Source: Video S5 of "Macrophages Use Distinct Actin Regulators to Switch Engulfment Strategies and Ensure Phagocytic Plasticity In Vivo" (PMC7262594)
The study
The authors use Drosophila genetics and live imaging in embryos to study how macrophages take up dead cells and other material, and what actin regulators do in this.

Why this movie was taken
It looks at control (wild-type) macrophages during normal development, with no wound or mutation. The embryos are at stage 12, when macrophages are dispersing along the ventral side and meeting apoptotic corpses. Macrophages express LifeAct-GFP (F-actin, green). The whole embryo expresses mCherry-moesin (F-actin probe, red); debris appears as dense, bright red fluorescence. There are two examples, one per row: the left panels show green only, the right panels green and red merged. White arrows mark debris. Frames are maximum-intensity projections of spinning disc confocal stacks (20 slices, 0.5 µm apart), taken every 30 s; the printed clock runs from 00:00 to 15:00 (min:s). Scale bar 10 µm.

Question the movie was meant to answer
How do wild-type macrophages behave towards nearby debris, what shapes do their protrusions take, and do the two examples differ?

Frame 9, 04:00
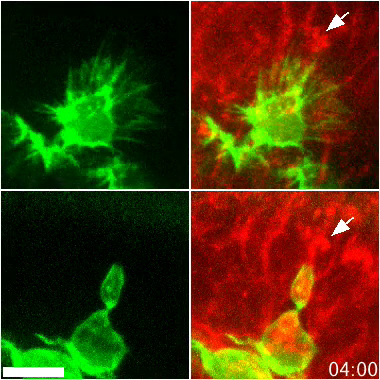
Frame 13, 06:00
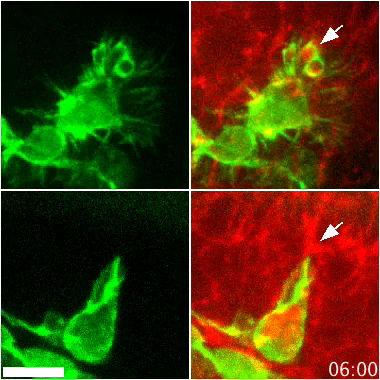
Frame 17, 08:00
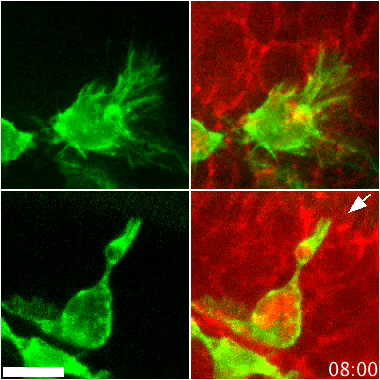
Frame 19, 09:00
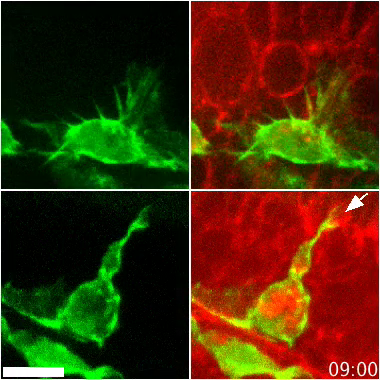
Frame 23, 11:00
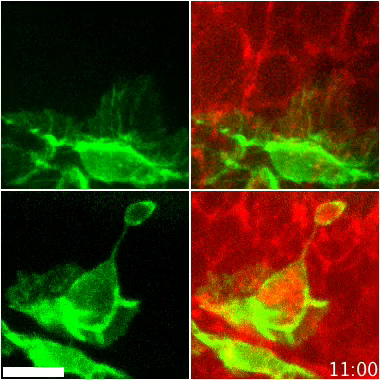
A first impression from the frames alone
One arm works as a relay: an engulfed cargo travels inward while the tip forms the next cup. Seen: an mCherry-filled, actin-rimmed bulge joins the body by 05:30, yet the tip stays extended and touches the next clump. At 08:00-10:00 the next bulge moves to the arm base while the tip narrows, flares and closes on another clump. The arm is thin on both sides of the bulge, like a bead on a string, and the distal tip hardly retreats. Known: phagocytosis is usually described as one cup followed by retraction to the body. Inference: the arm may carry out two polarised actin programmes at once, inward transport behind and cup assembly ahead. This would save rebuilding the protrusion and let a confined cell clear debris in series.

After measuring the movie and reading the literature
One macrophage arm swallows several debris clumps serially
In one fly-embryo macrophage squeezed into a tight space, a single thin arm stayed out while two of three tracked debris clumps were drawn in, and at its clearest a new mouth opened at the tip before the earlier clump had reached the cell body; the paper's own figure and methods already show this.

First, what could not be tested: cup sealing, actin flow, myosin and faster single-plane motion. The idea of two opposed actin programmes is therefore untested. What can be judged is geometry and timing, in one wild-type cell.

The lower macrophage in Video S5 sits in a narrow, debris-lined track and sends out one arm. For 2 of 3 tracked cargoes, the clump moves inward while the tip stays out or advances. The first is enclosed by frames 8-9. Its gap to the tip grows from 2.0 to 6.9 µm by frame 11, and with tissue drift removed it moves about 4.5 µm inward while the tip's position along the arm barely changes. The second falls from about 9.5 to 1.4 µm from the body between frames 16 and 20. At frame 20 a 3.2 µm cup, a 0.9 µm shaft and a 3.5 µm bead exist together.

Several measurements limit this. Cup 2 forms only after cargo 1 has merged with the body, so just 1 of 2 tracked successions truly overlaps. Between these captures the body edge moves up the arm, shortening its free length to about 4-6 µm, although the tip does not retreat. The third clump waits at the tip and enters as the arm shortens and the body spreads forward. Contact with the second clump is at about 06:30-07:00, not 05:30. An automatic track of cargo 2 failed.

Of five other movies, one shows two rings on one arm, in a slit mutant. One scar mutant filopod draws a bead in while its tip persists, without a second catch. In the dextran movie the arm shortens as the corpse enters, with new filaments ahead. Two show nothing of the kind in sampled frames. No second wild-type cell repeats the full pattern.

The best account is serial filopodial phagocytosis from one protrusion. Tip assembly with rearward flow or constriction behind the cargo would look the same as two separate programmes. The clumps may be fragments of one corpse.

The source paper already contains the core. Figure 4A shows this cell with arrows on the inward bead and the tip cup. Figures 2B and S1E show two cargoes or cups on one arm. The Methods describe multiple cups in the same protrusion and name this movie. Only the timing is left. The nearest contrast I opened is zebrafish microglia, which take one neuron at a time because of their single centrosome.

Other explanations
(1) Arm retracts fully between captures: rejected for cargoes 1 and 2, about 3%; the tip does not retreat. For cargo 3 arm shortening is what is seen. (2) The body or tissue slides past a stationary bead: contributes, insufficient alone, about 10%. The body edge does advance and tissue drifts about 5-7 µm by frame 21, but bead 1 moves about 4.5 µm inward in the tissue frame. For bead 2 the body's share was not separated. (3) Bead and tip belong to different cells stacked in projection: about 3%; green is continuous through the shaft in frames 16-20, though z-projection cannot exclude it. (4) The bead is an unsealed sleeve or fold: open, about 40%, no sealing marker. (5) Red is the macrophage's own mCherry-moesin: possible for rims, unlikely for the interiors of cargoes 1 and 2, uncertain for cargo 3. (6) Fragments of one corpse rather than separate corpses: open, about 50%; the paper describes 'small pieces of material'.

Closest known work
Nearest: PMC7262594 (source; opened in passages): same cell, same arrows, multiple cups per protrusion in Methods. What is left as new is only the timing and positions measured here (overlap in 1 of 2 tracked successions). PMC9674339 (passages opened): zebrafish microglia form a phagosome at a branch tip, and phagosome and centrosome move back to the soma, one neuron at a time, limited by the single centrosome. Same: tip capture and inward transport. Differs: in 1 succession here the next cup starts before the previous cargo arrives; its cargo is a neuron, here possibly fragments. PMC7612538 (passages opened): fly embryo macrophages take up multiple corpses successively; nothing on one arm in the passages read. PMC3791455 (search abstract only, not opened): filopodium hook, lamellipodium shovel. PMC6432709 (search abstract only, not opened): Dia generates rare probing filopods in fly macrophages.

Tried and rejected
Automatic red-blob tracking of cargo 2 (locked onto static tissue from frame 18; discarded). Phase-correlation drift gave about 37 px by frame 23; block matching in three regions gave 39-49 px, same direction. Full retraction, two-cell overlap and pure drift were considered and rejected as the main cause for cargoes 1 and 2. No repeated frames found. Six searches gave no direct match for one arm taking several cargoes outside the source paper.

